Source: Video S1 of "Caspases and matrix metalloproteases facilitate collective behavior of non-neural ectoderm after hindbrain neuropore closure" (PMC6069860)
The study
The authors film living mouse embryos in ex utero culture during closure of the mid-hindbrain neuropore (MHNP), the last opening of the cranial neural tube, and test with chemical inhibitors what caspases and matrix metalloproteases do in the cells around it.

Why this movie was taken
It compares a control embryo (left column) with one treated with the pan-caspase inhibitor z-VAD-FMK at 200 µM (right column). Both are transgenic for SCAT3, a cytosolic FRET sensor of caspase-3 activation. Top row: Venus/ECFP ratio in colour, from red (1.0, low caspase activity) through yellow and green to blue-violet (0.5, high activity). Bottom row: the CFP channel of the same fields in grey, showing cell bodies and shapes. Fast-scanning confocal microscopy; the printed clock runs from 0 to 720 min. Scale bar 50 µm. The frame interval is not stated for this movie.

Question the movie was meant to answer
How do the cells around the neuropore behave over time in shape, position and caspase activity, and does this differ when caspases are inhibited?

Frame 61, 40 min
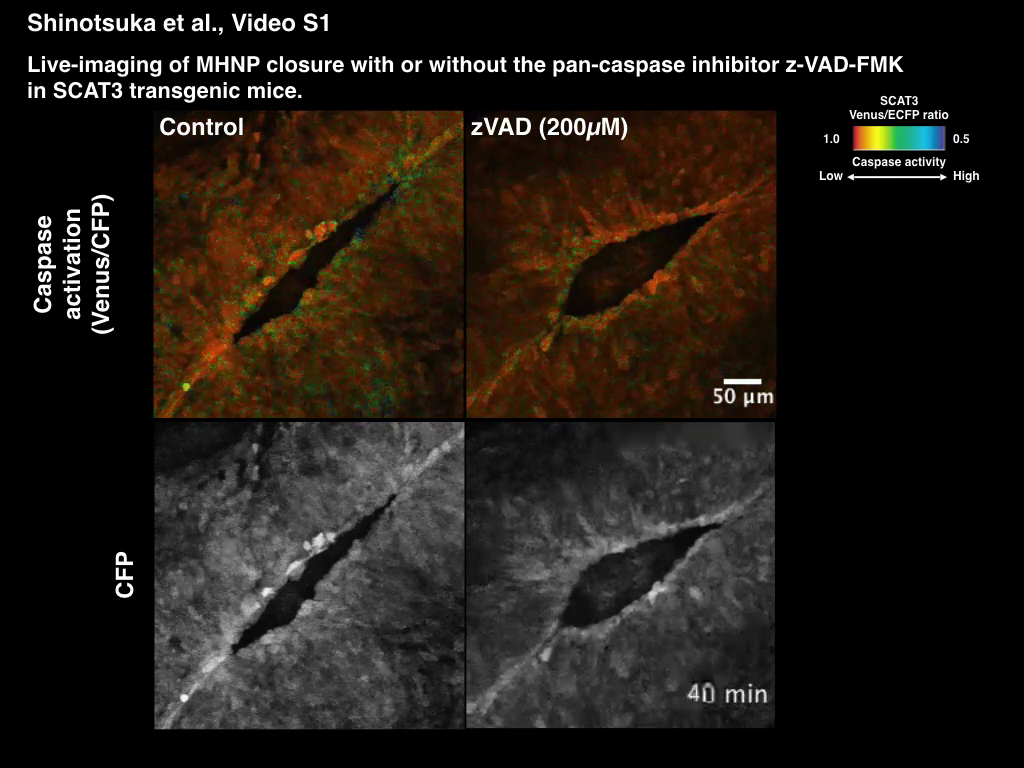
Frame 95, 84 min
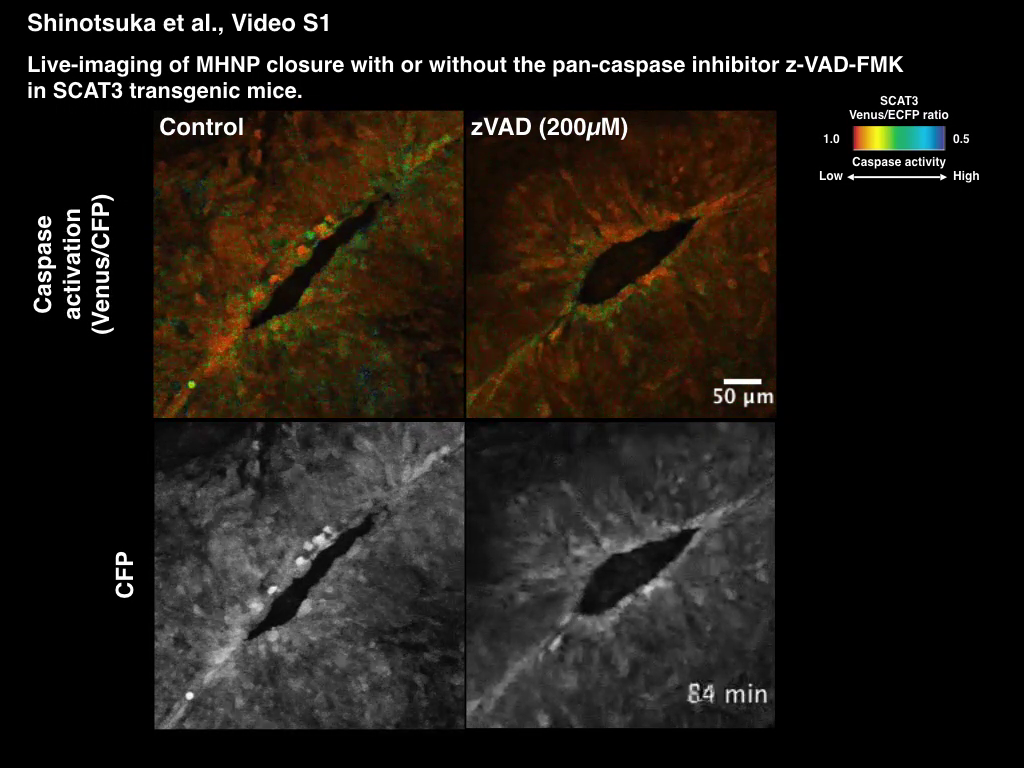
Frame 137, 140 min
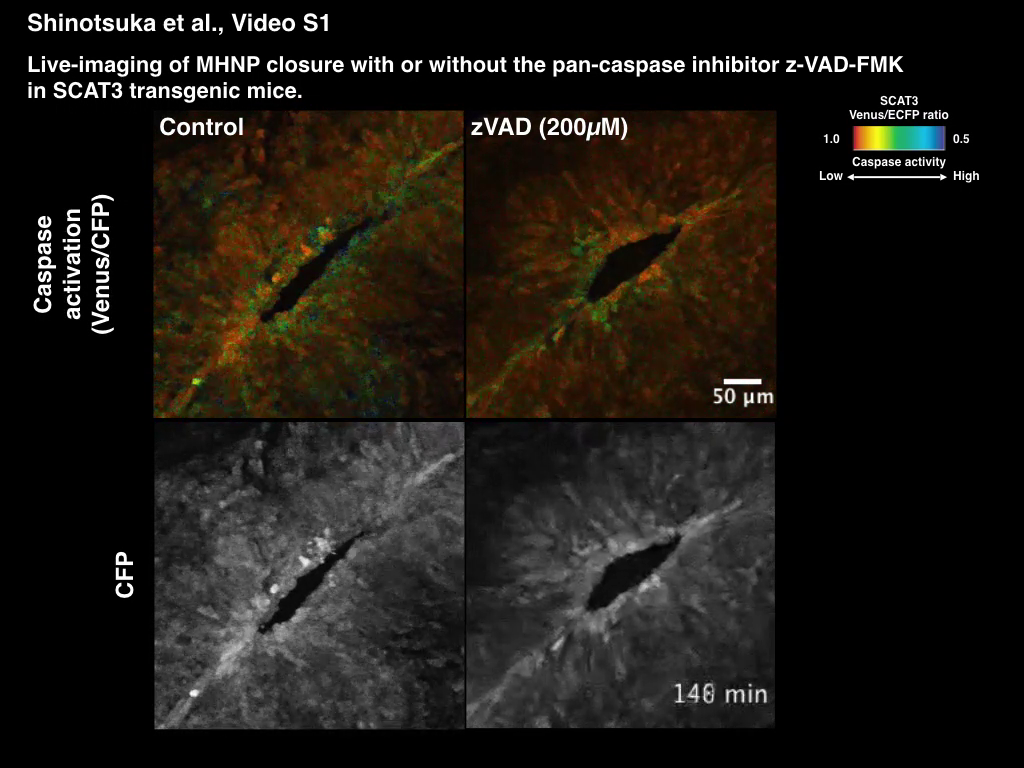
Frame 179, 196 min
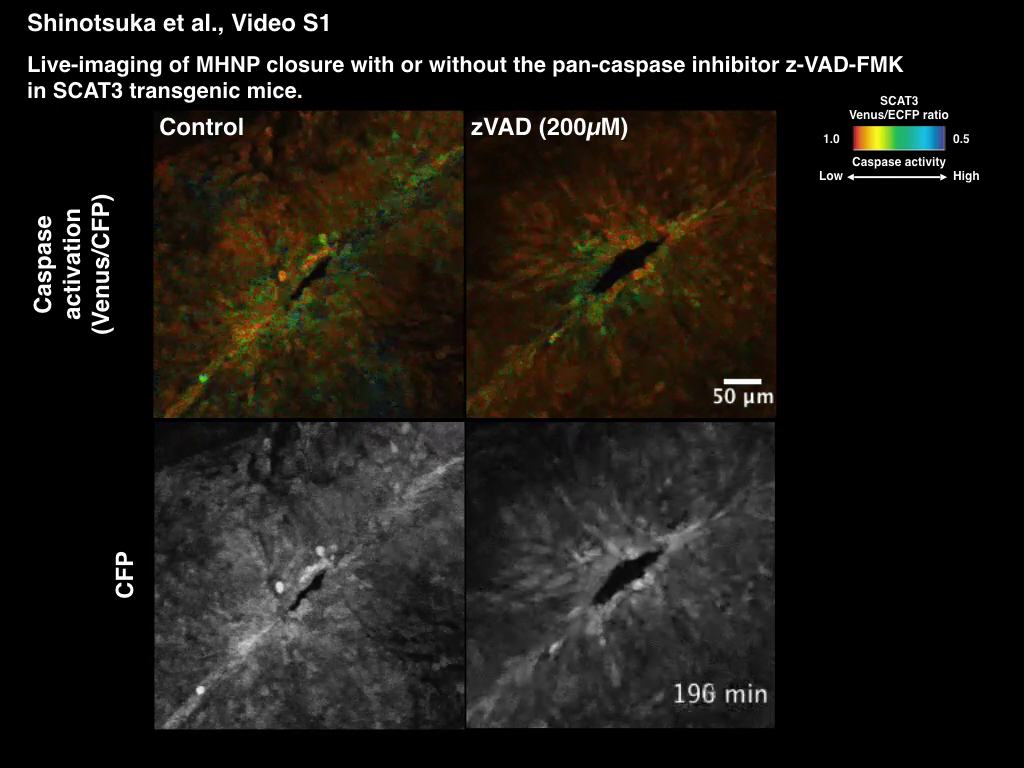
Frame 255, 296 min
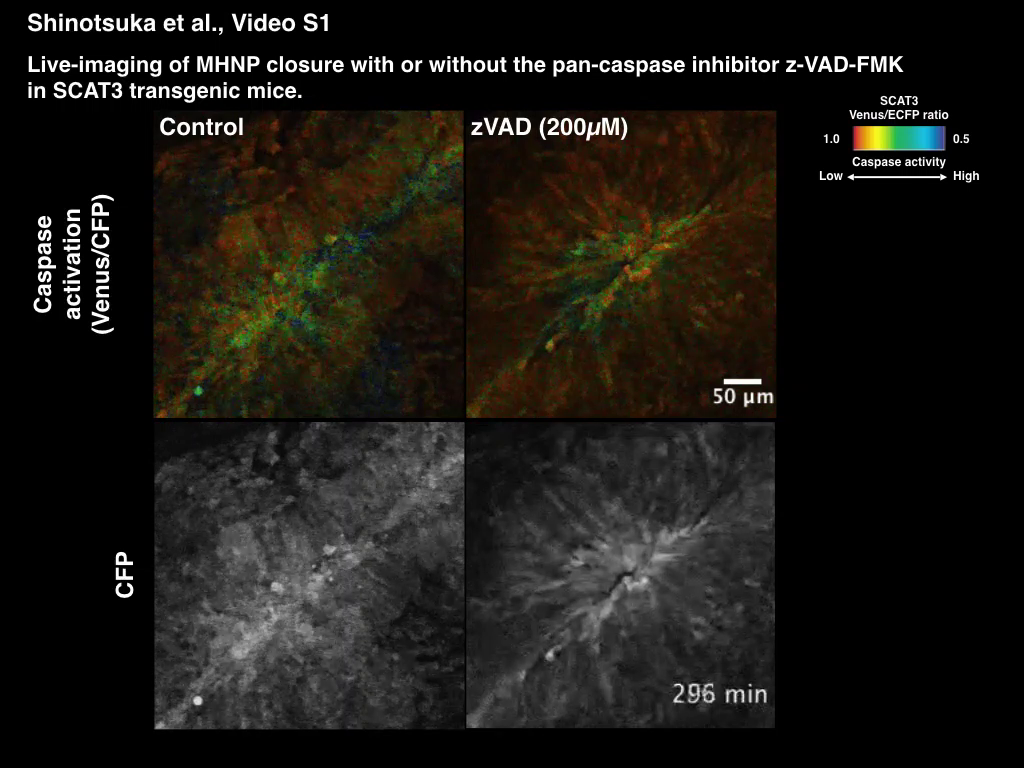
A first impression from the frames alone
A radial array of elongated cells builds up as the gap shuts, outlasts closure, then relaxes. Frames: elongated CFP-bright cells around the treated gap point increasingly toward it, form a spoke pattern that is strongest near 296 min, keep it past closure at about 310 min, and lose most of it by 720 min. Known: purse-string tension or crawling toward a gap can orient epithelial cells. Inference: the pattern may report a force field centred on the closure point, and its slow loss (hours) may reflect viscoelastic relaxation or rearrangement. The range extends many cell diameters from the rim, so the pull would not be confined to rim cells. The control shows a weaker version, probably because its gap was a narrow slit.

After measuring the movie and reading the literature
Cells point at closing gap, then round up
In one drug-treated mouse embryo, cells up to about 140 micrometres from the last hole in the hindbrain line up towards it as it closes and lose that alignment over the next hours, while the surrounding sheet is first drawn in and then spreads out again.

Limits first: no cut, inhibitor of contractility or membrane segmentation is available, so the cause is untested, and S1 holds one embryo per condition.

In the caspase-inhibited embryo the surface cells do form a spoke pattern aimed at the closing neuropore. Radial order of the CFP texture, midline left out, rose from 0.11 at 4 min to 0.29 near 319 min and fell to 0.12 by 704 min; a search over all centres picked the gap or new junction at nearly every time to 608 min. The pattern is strong to about 140 um and weak beyond. At 300 min 12 of 12 sectors were positive, and the later loss exceeds the drop in image coherence. The control shows a weaker version.

The pattern need not map forces. Flow is inward until about 200 min and outward from about 267 min by two methods. Drawing a sheet into a hole stretches it radially; spreading does the reverse. Strain at 61-101 um peaks shortly before alignment, and over 61-142 um the two correlate at 0.82-0.90. I therefore favour cell shape as a strain gauge, at 0.55 only. Several measurements oppose it: at 101-142 um strain falls while alignment still grows; the rim has most strain but least alignment; the control correlates at only 0.48-0.64; and S3b keeps its alignment while expanding.

Among the seven panels of the other movies, build-up is present in 4 of 7 (all three controls, one z-VAD embryo) and relaxation in 2 of those 4, both controls. For z-VAD embryos overall, build-up is 2 of 3 and relaxation 1 of 3. Contraction turns to expansion in 6 of 7 panels; in two controls this happens while a gap is still visible, so closure itself may not be the trigger.

The paper already states the core: bipolar cells before closure, 'stacked in bipolar shape' after closure with z-VAD, polygonal later in utero, and release from high tension as a suggestion (Figs 1-4). S3 agrees with its 'stacked' statement; S1 shows that the shape fades later in one embryo. Stretching of several rows towards a gap is known from fly wounds, and rim tension from this neuropore.

What is left is small: a measured course of the array and, in one z-VAD embryo, re-expansion as fast as its control (0.12 against 0.11 per h), only partly matched in S3.

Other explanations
1) A force field centred on the closure point (purse string/crawling), the first reader's reading. Could be the upstream driver of the inward flow, and rim tension is known here (PMC8126771). Alignment alone cannot locate a force; no ablation. 0.45 as main driver, not exclusive of the strain reading.

2) Active elongation or rearrangement of cells added to passive strain. For: items a, c and d above. 0.45.

3) In-place viscoelastic relaxation with no tissue movement. Against: the loss coincides with outward flow in the same annuli. For: S falls at 101-142 um with little strain change late. 0.15.

4) Outward phase from lumen inflation, growth or flattening of the midline groove, not elastic release triggered by closure. For: expansion is about equal along and across the midline at 290-345 min in z-VAD (0.055-0.059 and 0.050-0.068 per h), and outward flow starts before the gap is gone (z-VAD beyond 81 um at about 219-244 min; S2b and S2c strain turns at about 160 min while a gap is visible at 156 min). A projection of a flattening surface also mimics expansion. 0.45.

5) Focal-plane or projection artefact making the spokes. Against: 12 of 12 sectors, nuclear movies, E-cadherin in fixed embryos (Fig. 3). 0.07.

6) Noise or bleaching making the decay. Against: coherence drops about 15%. 0.05.

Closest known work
Nearest: PMC6069860 (source, opened): same cells, bipolar shape before and after closure, loss of bipolarity, release-of-tension idea. Left as new: the radial measurement against distance and time, and the comparison with strain.

PMC8126771 (opened, keyword passages): mouse hindbrain neuropore, purse string plus crawling, PIV showing wide displacement around the rim; the passages read do not describe a radial array outlasting closure.

PMC3994776 (opened, passages): fly wounds, several rows of cells stretch towards the wound and intercalate; same kind of shape change, other tissue.

PMC12731943 (opened, passages): cells near healed fly embryo wounds stay elongated, modelled as plastic against elastic response; same question of persistence.

PMC7008250 (abstract only): transitory semi-rosette at the spinal zippering point. PMC9148979 (abstract only): passive or active epidermal elongation in dorsal closure.

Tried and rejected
Threshold tracking of the gap in the z-VAD panel failed (uneven gap interior, dark corners), so fixed and blind-searched centres were used. The centre search on small nuclear images was noisy and often peaked elsewhere; only nominal-centre values are used, which makes the S2-S4 results weaker. The t = 0 strain values in S3 have an implausible sign and are ignored; by the same rule S4b, whose only clear contraction is at t = 0, is not counted as a reversal. The claim in my first draft that 7 of 7 panels reverse, and that re-expansion starts after closure, did not survive this check. Noise or bleaching as the whole cause of decay was rejected.

